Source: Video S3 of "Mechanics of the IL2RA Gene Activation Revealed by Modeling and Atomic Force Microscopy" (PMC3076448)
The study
The authors combine computer modelling of DNA shape with atomic force microscopy (AFM) in liquid to examine the promoter region of the human IL2RA gene, as naked DNA and with bound proteins or nucleosomes.

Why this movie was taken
It is one of three time-lapse movies of single naked 1290 bp IL2RA promoter fragments (PCR product from human placenta DNA, no proteins or cells). The molecule lies on mica in aqueous buffer with a low nickel concentration (10 mM Tris-HCl, 0.1 mM NiCl2, pH 7.9), held loosely enough to move. There is no fluorescent label: AFM records surface height, and brighter colour presumably means higher. Single panel. Scans ran from top to bottom, one image every 37 s; the movie has many more frames than the roughly 10 scans typical of a series, so frames may be repeated or blended. No clock or scale bar is visible; at the authors' 0.36 nm per bp the fragment would be about 460 nm long. The two ends and the transcription start site are not marked.

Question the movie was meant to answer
Does the shape of the DNA molecule, or the height along it, change over time, and if so where?

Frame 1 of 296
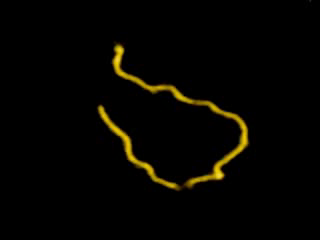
The molecule is a single double-stranded DNA fragment carrying the promoter of IL2RA, the gene for the alpha chain of the interleukin-2 receptor, which T cells switch on when activated. In the cell, nucleosomes and transcription factors bend and package this stretch. Here it is naked, so its shape must come from its sequence, thermal motion, contact with the surface and perhaps the scanning tip. Nickel ions bridge the negatively charged backbone to negatively charged mica. In other work about 1 mM nickel already holds DNA loosely enough to change shape (PMC12478299), so at 0.1 mM segments can probably detach, shift and rebind. The experiment asks whether particular sites bend, or change height, more than others.

The duplex now lies as an open horseshoe, with its two free ends on the same side and no crossing of the two long arms. Gentle waves run along both arms, as expected for a semi-flexible polymer, but one site on the lower arm turns by about 75° within roughly 12 nm and stands high, perhaps a tight kink, a tiny loop or a segment lifted off the mica. The stretch just behind one free end stands equally high, and that end is thickened, possibly folded back. Farther along the lower arm the height signal falls to about a fifth of its usual level over some 15 nm, yet a faint link joins the flanks. That favours one continuous molecule, with local strand separation there or a mobile segment the tip traced poorly; one image cannot decide.

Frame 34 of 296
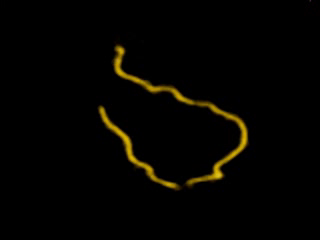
The duplex keeps almost the same path, so the nickel-mediated contacts with mica are holding most of it in place. The frame is a mixture of two scans, the new one making up about two thirds, so its small shifts are a fade from one shape to the next and say little about how fast the DNA moves. The sharp bend and the low stretch beyond it stay at the same sites. Because a new scan has entered, the persistence of the low stretch argues against a single missed trace.

The faint link across the low stretch weakens markedly, from nearly a fifth to under a tenth of typical strand signal. The DNA there may lie lower or move more, or the tip may follow it less well; local strand separation or a break also remains possible.

Height changes differently at the two sites that stood highest. The bend dims only with the rest of the molecule and remains about 1.4 times the typical strand. The stretch behind the thickened end loses about half of its excess relative to the rest, so that segment has probably settled closer to the mica. The tip beyond it now resembles a short hook, which fits the earlier guess of a folded-back tip. A free end, tethered on one side only, should rearrange more easily than the interior.

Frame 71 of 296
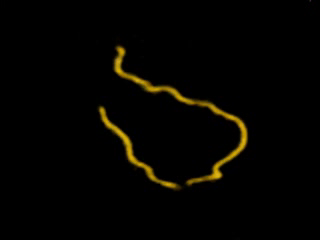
The nickel-mediated contacts still hold the duplex in the same horseshoe, but the faint DNA signal across the low stretch is lost. About midway through this interval the link falls to background, and it has barely begun to return, while the flanks stay aligned about 17 nm apart. DNA that has become too low or too mobile for the tip to trace would look like this, and so would strand separation. A break could too, although its new ends might be expected to drift apart unless the mica pinned them.

The hook at the free end has kept its form, so the folded-back tip, if that is what it is, looks fairly stable rather than flicking about. The sharp bend also persists and is still the highest point, though by a smaller margin, which makes a passing thermal fluctuation less likely. A sequence-favoured bend or a kink trapped by the surface would both fit.

In the upper arm, a short stretch first becomes thinner and lower, to under half the typical signal, and then fuller. Its height therefore varies, although this last frame is a blend of two scans.

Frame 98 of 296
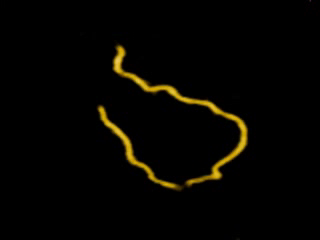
The duplex stays bound along the same horseshoe, but the height along it is redistributed. The stretch just behind the hooked end becomes the highest part of the molecule, about 1.4 times the typical strand, while the rest also brightens. This frame is almost entirely one new scan, so blending cannot explain the local excess. The segment may be held less tightly to the mica, though a change in how the tip tracks it would look similar. The hook itself opens a little into a smoother, tapering tip, so this end does still rearrange, and a stable fold now looks less certain.

The sharp bend on the lower arm keeps its shape but no longer stands out in height, so its geometry is more persistent than its elevation. In the low stretch beyond it, the faint link between the flanks returns, to about a tenth of the typical strand signal. Its recovery favours continuous DNA that is low or mobile over a permanent break, without excluding strand separation.

The formerly thin stretch of the upper arm now matches its neighbours, so its low height was temporary, unlike the low stretch in the lower arm.

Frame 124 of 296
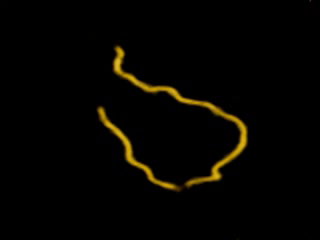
The duplex stays bound along the same horseshoe, and nothing in this frame shows a segment moving on its own. The image is an almost equal mixture of two scans, in which the molecule has shifted as a whole by about 2 nm. Overlaying them rounds off small features, so the straighter upper arm, the smoother shoulder near the outer turn and the softened corner near the plain end need not be DNA relaxing between nickel contacts.

The stretch behind the hook loses only part of its extra height and is still the highest part of the molecule. That segment therefore remains raised, or differently tracked by the tip, for now.

The sharp bend persists as the most abrupt turn in the molecule. The faint link across the low stretch keeps about the strength it regained earlier, so continuous DNA that is low or mobile there remains the better-supported reading. Local strand separation is still possible.

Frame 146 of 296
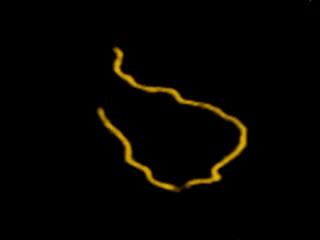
The duplex keeps its horseshoe, but the upper arm adopts a new shape. The shallow trough and hump midway along it flatten, and the shoulder beyond them becomes a more even slope. This frame is nearly a single new scan, and the change remains after allowing for the whole molecule's shift of about 2 nm, so short segments have probably slipped between nickel contacts. The fade between scans still gives no rate. The outer turn looks more angular, with two blunt corners, but its path moves by less than 1 nm and the whole strand is drawn more sharply, so a real redistribution of bending there is uncertain.

The hooked tip curls slightly further sideways, so the partial opening seen earlier was not lasting. The stretch behind it loses most of its remaining extra height, and that excess was therefore temporary.

A short stretch of the upper arm again becomes thinner and lower, to somewhat over half the typical signal, within about 10 nm of the stretch that was low near the start. The same DNA, or the same patch of mica, may favour low height there.

The sharp bend and the low stretch beyond it stay in place. A faint link still spans the latter, so low or mobile DNA remains plausible, but strand separation or a pinned break is not excluded.

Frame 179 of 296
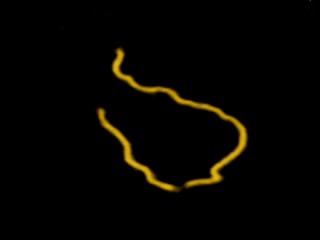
The duplex keeps the same horseshoe while both free ends move and parts of the upper arm return toward an earlier form. A shallow trough and hump reappear midway along that arm, and the steeper step beyond them eases. The arm as a whole nevertheless stays closer to its latest shape than to its first ones, so small reversible waves seem to ride on a lasting rearrangement, as expected if some nickel contacts have shifted and others still let segments fluctuate. The outer turn looks rounder again, but the shift is under 1 nm and the image is a blend of two scans, so it is weak evidence for movement.

The hooked tip swings more upright, opening its curl for a second time, so it behaves more like a mobile end than a stable fold. Its free end is moving by several nanometres, far more than the interior. The plain end, nearly straight before, gains a slight bend near its tip.

The thin stretch of the upper arm becomes fuller, so its height varies again. In contrast, the sharp bend and the low stretch keep their positions. Only a faint link crosses the low stretch, leaving its cause unresolved; sequence or surface pinning could explain the persistence of either site.

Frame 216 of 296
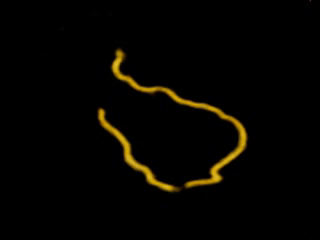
The duplex is nearly still along its length, and the clearest changes are again at its free ends, where DNA is tethered on only one side. The hooked tip fades and broadens because two scans are overlaid here, one with the tip upright and the next with it turned sideways. The end has therefore changed position between scans, but the smear itself does not show it in motion. The curve just behind the tip stays bound and is the highest part of the molecule. The end now reads as a single curved strand, so the early suggestion of a folded-back tip looks unlikely. The plain end turns a little more upright, continuing its earlier bend.

Midway along the upper arm, the hump thins and its far side eases into a smoother slope, though blending contributes to this smoothing.

The sharp bend and the low stretch stay in place. The link across the low stretch is no stronger, so low or mobile DNA, strand separation and a pinned break all remain possible.

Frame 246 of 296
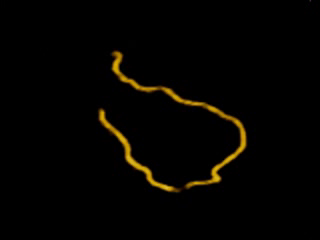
The duplex returns close to the overall shape it had around frame 146, while its height pattern changes. The hooked tip curls sideways again into a distinct crook, and the curve behind it stays bound. The two scans resemble each other more than either resembles the one between them, yet they differ clearly in detail, so this is a new image of the DNA and not an earlier scan shown again. A tip that revisits a sideways position fits reversible thermal movement of an end held on one side. The outer turn looks angular again, but as before this comes with a thinner, more sharply drawn strand, so a sharper scan may explain it.

In the upper arm, the slope beyond the midpoint becomes a flatter step followed by a steeper descent, and a short stretch on the hump drops to about half the typical height signal. Segments there have probably settled or been traced less well.

The highest point is now on the plain-end side of the low stretch, close beside it. Height on this flank tapers gradually toward the faint link, whereas the bend-side flank falls abruptly. That fits low or mobile DNA but still does not exclude strand separation or a pinned break. The sharp bend keeps its place and remains modestly raised.

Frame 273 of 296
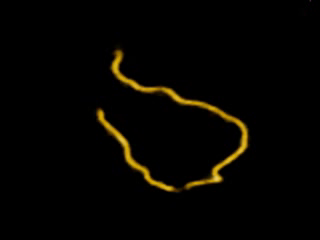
The sharp bend on the lower arm becomes the highest part of the duplex, and its corner grows more pointed. The whole molecule brightens, but the bend gains more than its neighbours, from about 1.2 to 1.4 times the typical strand, although the frame is only halfway into a new scan. Its elevation has come and gone while its geometry has persisted, as if DNA at a lasting bend intermittently lifts from the mica; a transient tiny loop would also fit. A stretch of the plain-end arm rises as well, to about 1.3 times the typical strand, so the gain in height is not confined to the bend.

The link across the low stretch strengthens only slightly as the rest brightens. Its low height is strongly local, but its cause is still unresolved.

The outer turn and the plain-end arm shift slightly apart. An even stretch of the image accounts for most of this, so scanner distortion is more likely than segments slipping between nickel contacts. The hooked tip looks more upright because an overlaid new position is replacing the crook, with faint signal appearing beyond it. The upper arm's flat step smooths out and its short low stretch fills in, though blending adds to both. The gradual fade gives no rate for any of these changes.

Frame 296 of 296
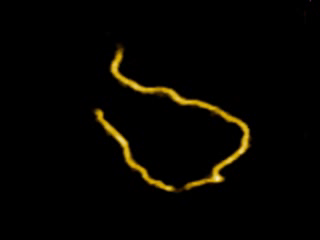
The sharp bend rises further above the rest of the duplex, to about 1.6 times the typical strand, and the notch on its outer side partly fills, so the corner becomes a compact knob. The molecule brightens elsewhere too, with high spots at the outer turn, in the upper arm and, most strongly, on the plain-end arm at about 1.4 times the typical strand. The bend still gains most. DNA lifting at a tight kink or closing into a tiny loop would both fit, and a scan blending in gradually gives no rate.

The once-hooked tip loses its crook and extends as a straight, tapering strand, confirming a mobile end rather than a stable fold. The plain end instead curls sideways at its tip. Most of the interior stays bound; the whole molecule appears about 5% wider than before, probably a scan distortion.

The low stretch remains, but its faint link is now as strong as at the start, about a sixth of the typical strand. Over the movie, then, the link faded to background and recovered, which favours continuous DNA that is low or mobile over a lasting break. Shape varies mainly at the ends, with small waves and one lasting rearrangement in the upper arm. The bend stays in place while its height varies. This one molecule cannot separate sequence effects from surface pinning.

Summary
Without proteins, the shape of this IL2RA promoter DNA is set by sequence, thermal motion, surface contact and perhaps the scanning tip. Nickel ions bridge its backbone to mica, probably loosely enough for segments to slip or rebind. The movie consists of seven distinct scans (near frames 1, 50, 100, 149, 199, 248 and 296) faded into one another, so at 37 s per image it covers about 3.7 minutes if the scans are consecutive. Frames between these are overlays and give no rates.

The duplex kept an open horseshoe. Its interior moved by only about 1 nm between scans. Small waves came and went, but the upper arm also took on a different shape between frames 100 and 149 and largely kept it. The ends, tethered on one side only, moved more: the hooked tip shifted by about 7 nm at its free end, lying sideways near frames 50, 149 and 248 and upright near 199 and 296, while the plain tip bent or curled late.

Two sites stayed in place: a sharp bend on the lower arm and a low stretch beyond it. The bend stood about 1.4 times as high in signal as the typical strand at frame 1, was unremarkable at 98 and reached about 1.6 times at 296, as if DNA there lifted or formed a tiny loop.

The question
Yes to both parts, but the movie answers "where" only partly. Shape changes mainly at the free ends, and modestly in the upper arm; apparent changes in the outer turn are under 1 nm or fit a stretched last scan. Height varies at the sharp bend (1, 98, 296), behind the hooked end (high at 1 and 98, lower at 50 and 149), on the plain-end arm (high at 296), and in the upper arm, where stretches within about 10 nm of one another were low near frames 1, 50, 149 and 248 but not near 100 or 199. The low stretch in the lower arm persists throughout.

These sites cannot be assigned to promoter sequences because the ends and transcription start site are unmarked. Brightness and strand width also differ from scan to scan, and the display colour is not a calibrated height, so small height changes are uncertain. One molecule cannot separate sequence-encoded behaviour from surface pinning.

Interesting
1. The low stretch has a faint link that fell to background near frame 50 and then recovered, to about a sixth of typical signal at frame 296. Its length stayed at roughly 15–17 nm (about 40–50 bp), with no steady lengthening. This favours continuous DNA that is low or mobile over a lasting break; confidence is moderate. Strand separation is possible, but poor tracing by the tip is too, since the companion molecules also show low stretches. Calibrated height profiles, single-strand-specific nuclease and temperature changes would test it.

2. In the two companion movies of this fragment, one sharp corner also becomes a compact high knob. Measured along the strand from one end, the knobs lie at about 0.41 of the length here, 0.36–0.38 in Video S2 and 0.41–0.45 in Video S1. A sequence-favoured kink or loop roughly 460–580 bp from one end would fit. Confidence is low, because the ends are unlabelled, so each molecule could be read from either end, and there are only three molecules. In other work, kinks were statistically negligible in naked DNA on mica in solution (PMC4267637), so trapping by the surface or tip remains a serious alternative. End-labelled molecules and mutated sequences would test this.

3. The hooked tip repeatedly returned to a sideways position (50, 149, 248), suggesting a few preferred positions, perhaps set by nickel contacts. These are distinct images, not one scan reused. However, they are also the scans with the thinnest, dimmest strand, so an alternating scan condition could contribute. Confidence is moderate for mobility and low for preferred positions. Faster imaging at several nickel concentrations would help.

